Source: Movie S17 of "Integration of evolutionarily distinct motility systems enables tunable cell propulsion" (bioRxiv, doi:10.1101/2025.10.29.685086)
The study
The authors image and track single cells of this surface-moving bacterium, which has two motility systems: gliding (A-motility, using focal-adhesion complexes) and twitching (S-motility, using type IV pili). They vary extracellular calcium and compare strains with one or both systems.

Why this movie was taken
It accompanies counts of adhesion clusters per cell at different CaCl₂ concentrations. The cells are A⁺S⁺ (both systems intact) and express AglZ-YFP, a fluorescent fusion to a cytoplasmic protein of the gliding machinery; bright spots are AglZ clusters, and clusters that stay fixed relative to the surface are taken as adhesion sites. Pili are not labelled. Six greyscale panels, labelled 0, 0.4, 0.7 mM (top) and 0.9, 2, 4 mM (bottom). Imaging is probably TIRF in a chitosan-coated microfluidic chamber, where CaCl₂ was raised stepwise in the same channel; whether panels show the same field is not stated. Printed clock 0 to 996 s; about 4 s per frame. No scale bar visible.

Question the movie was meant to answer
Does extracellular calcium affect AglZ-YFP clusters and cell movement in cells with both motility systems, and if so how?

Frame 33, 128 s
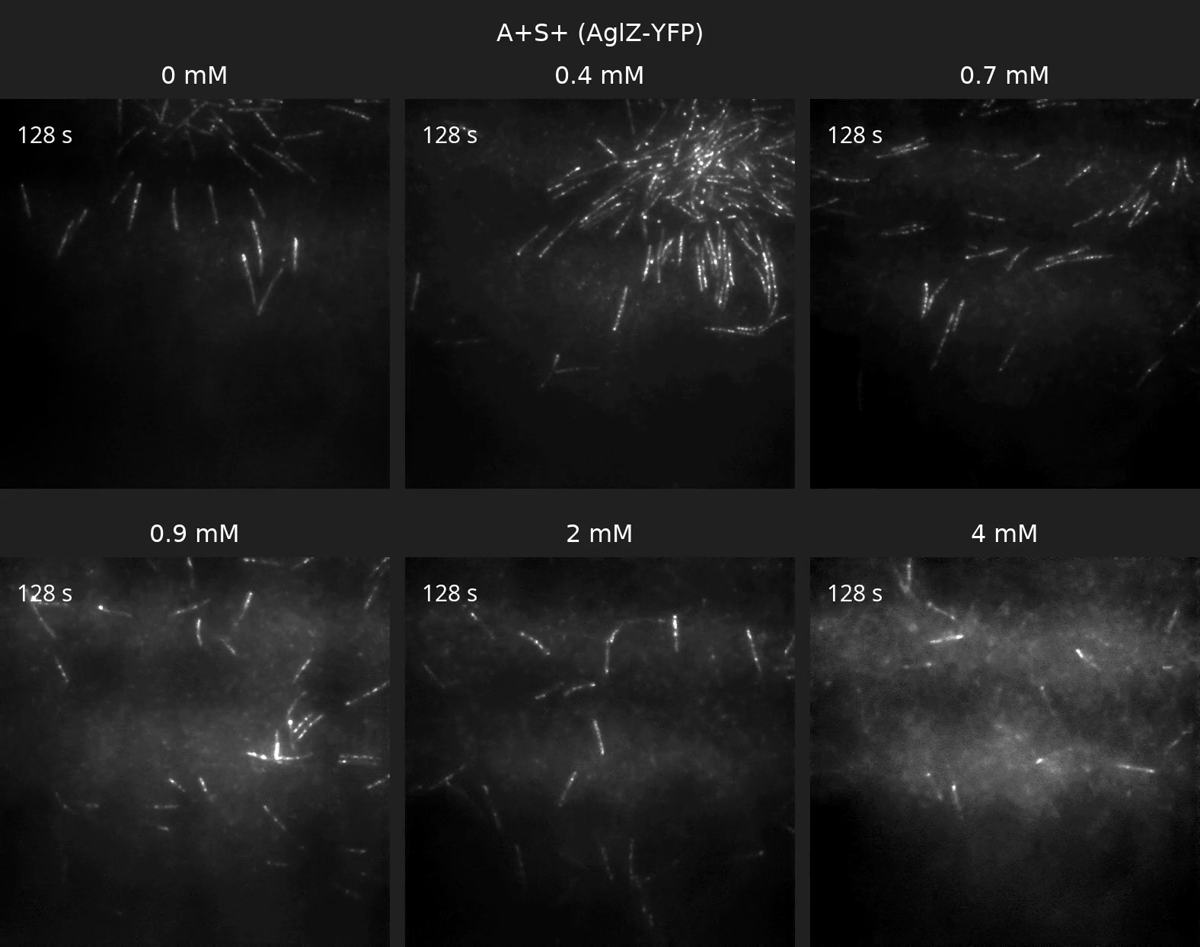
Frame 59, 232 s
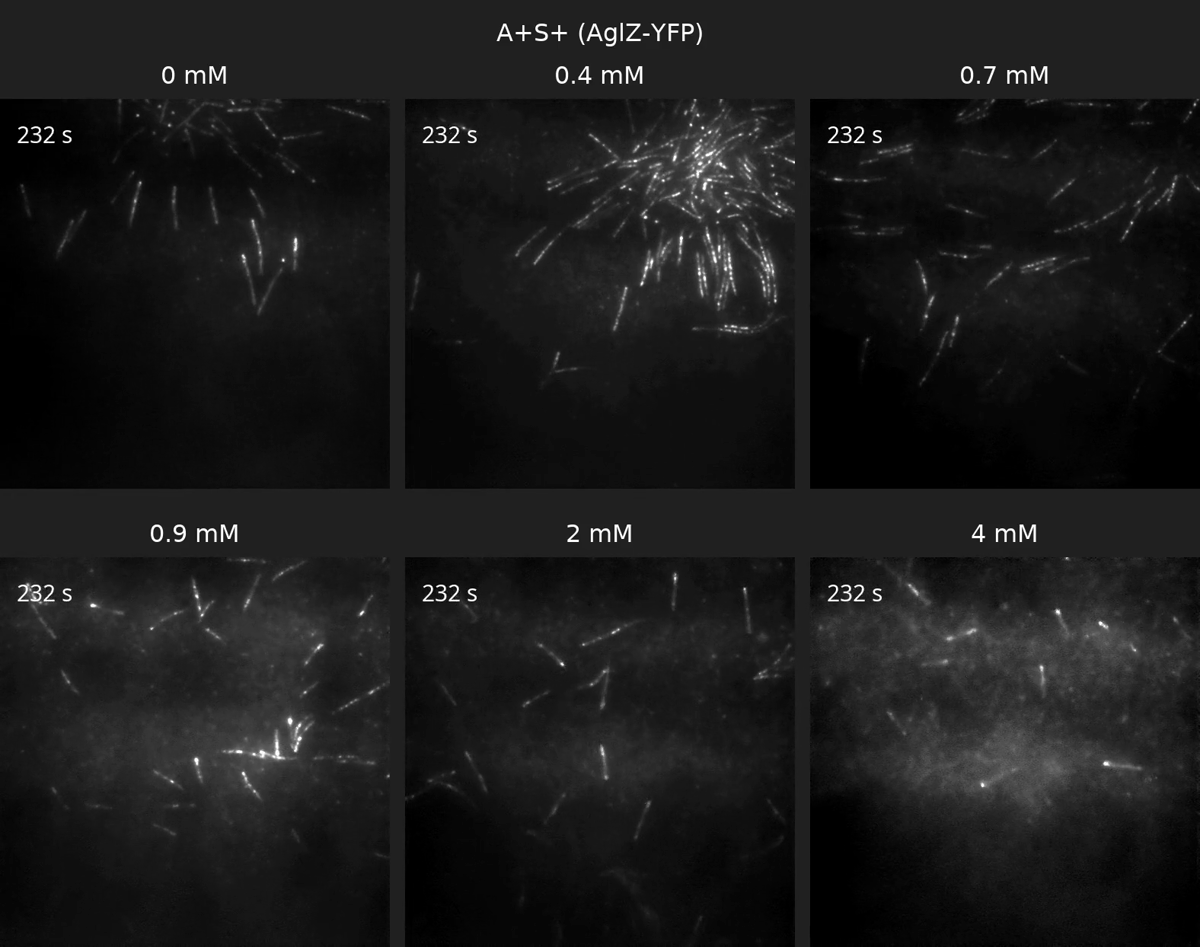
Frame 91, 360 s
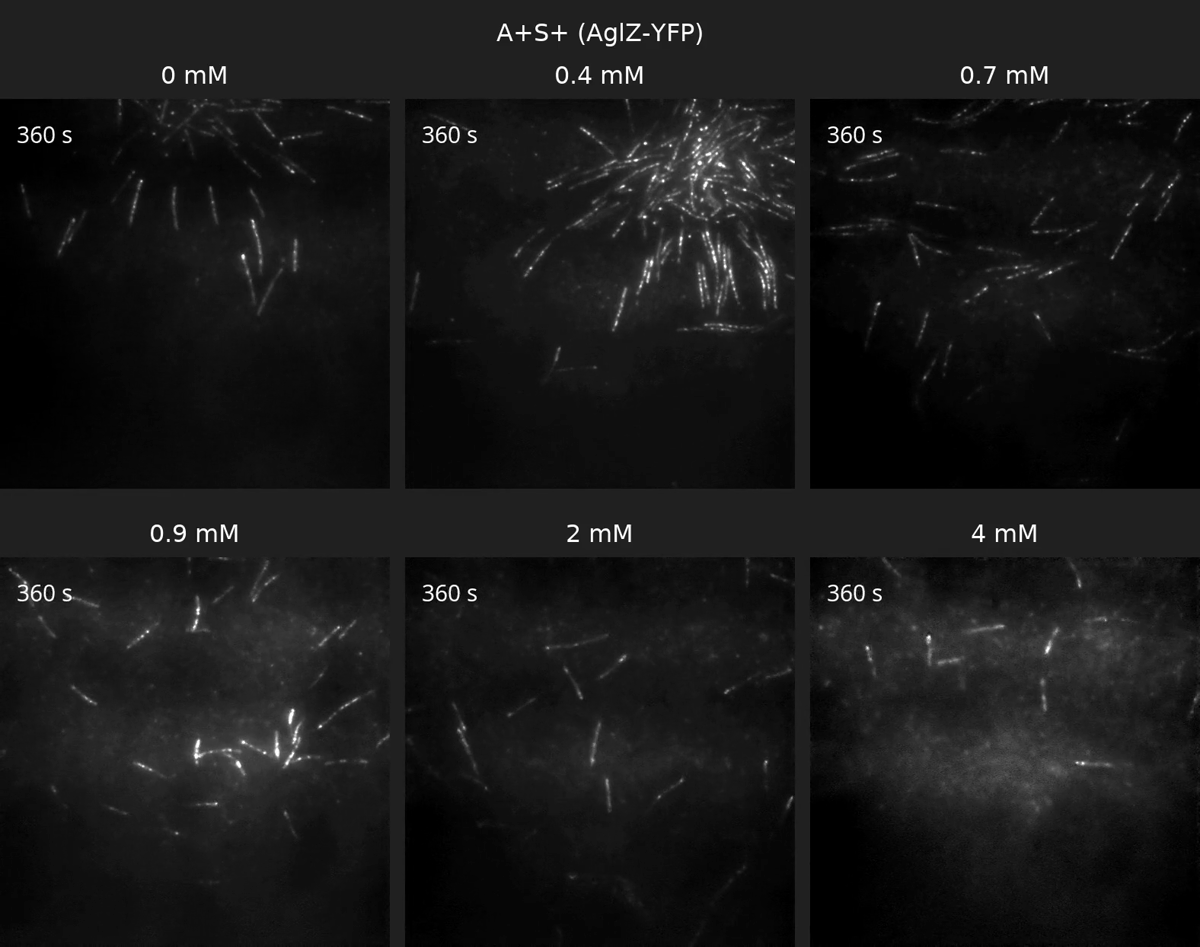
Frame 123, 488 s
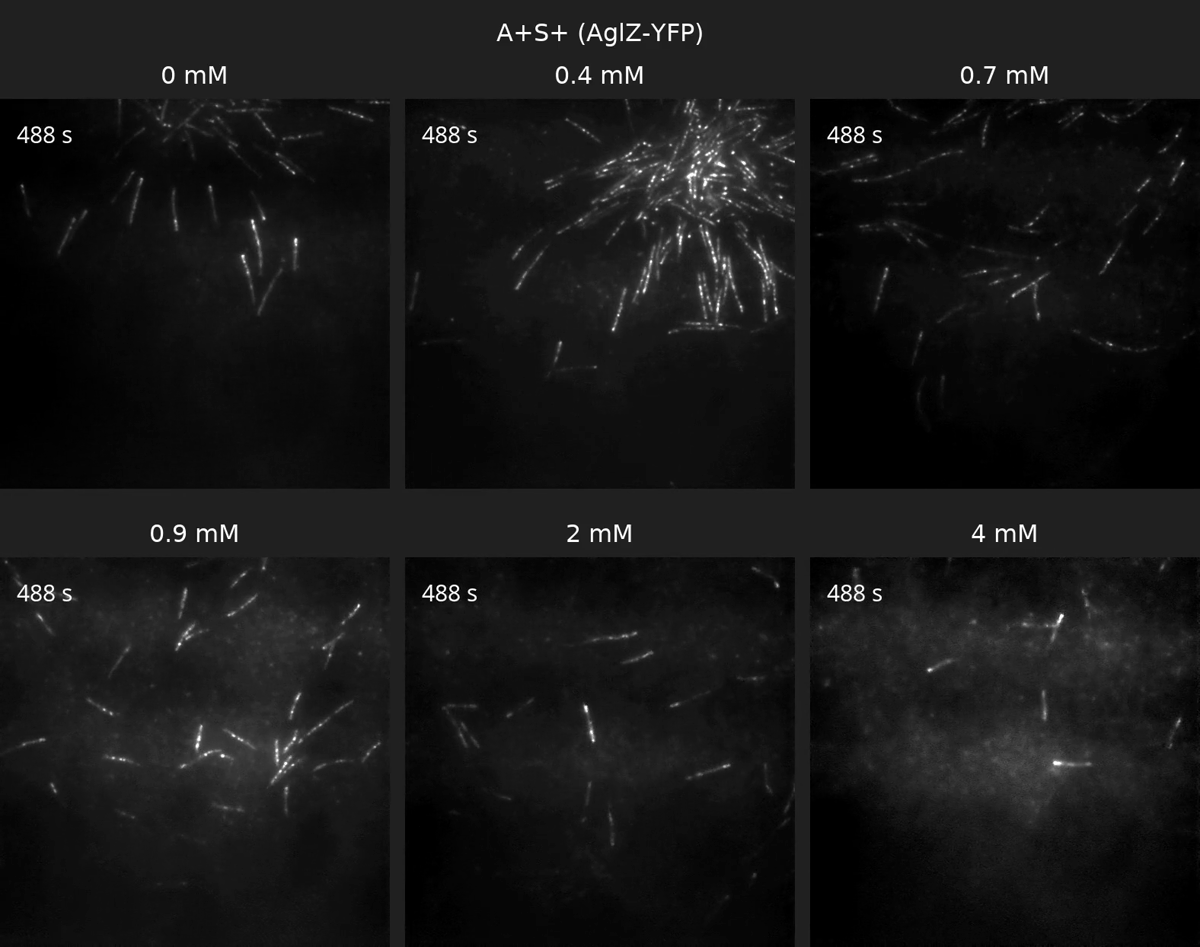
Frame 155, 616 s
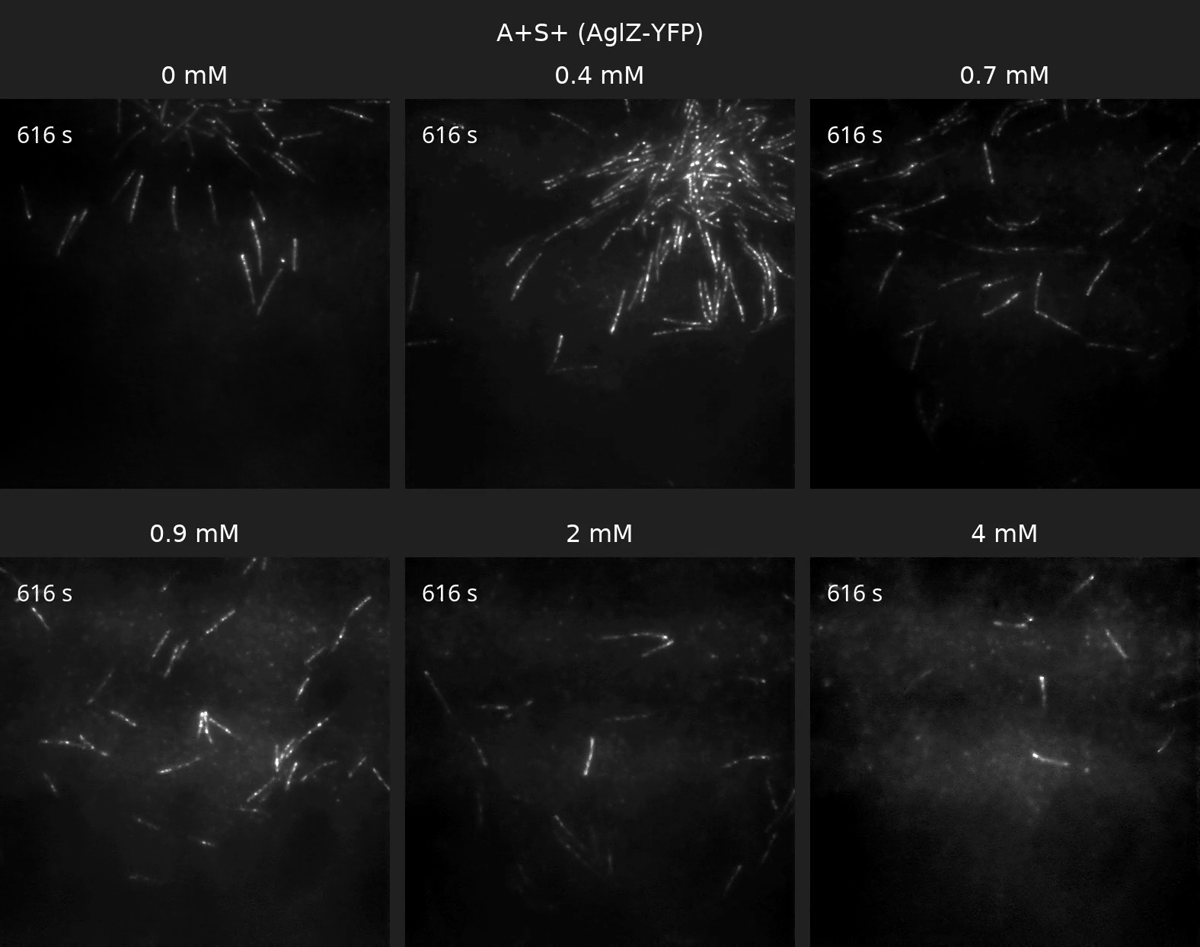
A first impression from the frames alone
AglZ spots leave a pole and travel inward along a cell that does not move: gliding transport may run with its clutch disengaged. Seen: during the movie (noted near 180 s and near 540 s), AglZ spots shift from a pole toward mid-cell while the body stays put. In a propelling cell the reverse holds, with the spot fixed to the surface and the body moving. Established: gliding complexes are carried toward the lagging pole by a proton-driven motor, and CglB, the surface adhesin, has an integrin-like metal-binding domain. Inference: without calcium the internal motor may still carry complexes while the outer adhesin fails to hold, so calcium would gate the coupling step rather than assembly or motor activity. The spots are dim, and the evidence comes from one rod.

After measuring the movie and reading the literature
Gliding-protein spots travel inside one near-still cell
In one nearly motionless bacterium filmed without added calcium, spots of a gliding-machinery protein twice left the same end, moved one to two and a half micrometres inward and then stopped; whether missing calcium uncouples the machinery from the surface was not tested.

The deciding tests could not be run from these files: calcium added to the same cell, a body marker, an uncoupler. The statistical test that could be run came out against generality. Rod E alone does not beat its surrogates (p = 0.17), nor do eight wild-type rods pooled (p = 0.12).

What is seen is narrower. In one curved rod of the 0 mM panel, both events named by the first reader are present (2 of 2; kymograph; montage). The upper pole lights at about 175-200 s, spots then appear progressively further down the cell, and by 240-250 s they have stopped about 2.5 um from the pole. The cell ends move less than half a pixel and the field does not drift. From 540 s the same pole releases spots again, which run about 1.3 um and park; here one end shifts by 0.2 um. The trace endpoints were chosen by eye, and sequential blinking of neighbouring sites is not fully excluded. Slanted lines in three other rods are by eye only.

Displacement of AglZ without matching body movement is thus supported in one rod. That missing calcium opens a clutch is untested. The natural reference is the mutant lacking the adhesin CglB: the authors' Fig S4h and one of six 0 mM cells in Movie S19 (rod c, p = 0.02) show inward streaks. By eye the wild-type rod differs, its spots parking after a run. The numbers do not back this as a strain difference: the moving fraction of spot-time is about 0.1 in both. Two of eight pilus-less cells seem to shift past fixed spots at 0 mM (unmeasured), and the authors report gliding and the most static clusters there (Figs 3e, 4j), which speaks against a general loss of adhesion. In a still cell, a spot fixed to the surface and one fixed in the cell look identical.

I favour ordinary trafficking from the active pole in a cell that is held or not yet propelled (45%), over a calcium-gated clutch (25%), redistribution without the motor (20%) and blinking or body motion (10%).

The kind of event is known: gliding motors move, stall and move again (PMC11444678), and carry beads on immobilised cells (PMC4014417). The paper reports unanchored trafficking in the adhesin mutant; in what I read it does not describe it in still wild-type cells. What is left as new is one rod.

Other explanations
(1) Calcium-gated clutch: CglB fails to hold and complexes slip, 25%. For: transport in a still cell is also seen without CglB (1 of 6 cells; Fig S4h) and the moving fraction is alike in both strains; the authors name a predicted metal-site motif on CglB; the buffer contains citrate, which can chelate calcium. Against: two of 8 pilus-less cells at 0 mM (a, f) seem, by eye and unmeasured, to shift past fixed spots, and some spots in f move too; the authors report gliding at 0 mM; rod E's spots stop and stay. (2) Transport of incomplete complexes before they engage, in a cell held for another reason: a form of the best explanation, not separable from it here. (3) Redistribution by diffusion or polarity switching without the motor, 20%: bright ends do swap; ordered compact spots in E argue against it. (4) Sequential blinking of neighbouring sites, tilt or body motion, 10%: drift is excluded, end motion is excluded for event 1 only, and blinking is not excluded, since rod E does not beat time-shifted surrogates (p = 0.17).

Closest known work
Nearest opened: PMC11444678 (passages): gliding motors move, stall and move again, moving units carrying incomplete complexes. Same pattern; differs in single AglR molecules on agar, no calcium series. What is left as new is AglZ clusters doing this in one nearly still wild-type rod on chitosan without added calcium. PMC4014417 (passages): beads carried by gliding motors on immobilised cells, stalling near 12 pN; motors run while the body is held, but beads, not AglZ. PMC9120999 (passages): stationary, directed and diffusive motor states; engagement rises on harder substrates. PMC4488436 (passages): AglZ fails to form normal clusters without outer Glt parts. PMC13104615 (passages): review naming CglB as mediator of strong substrate binding. PMC9946355 (CglB paper): not in the open collection, not checked.

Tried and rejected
First tracker missed the visible runs in E. Revised tracker caught part of event 1 only. Best-line search did not separate data from surrogates. First asymmetry test was edge-biased; the centred one was not significant for rod E or the pooled WT rods. Ridge traces in rod I failed and H was never traced. Dropped from the earlier draft: that WT spots park more than those without CglB, since the moving fractions are equal, and that most 0 mM cells are still. Not done: spot speed against gliding speed at higher calcium; body speed in S16; end positions in S19.

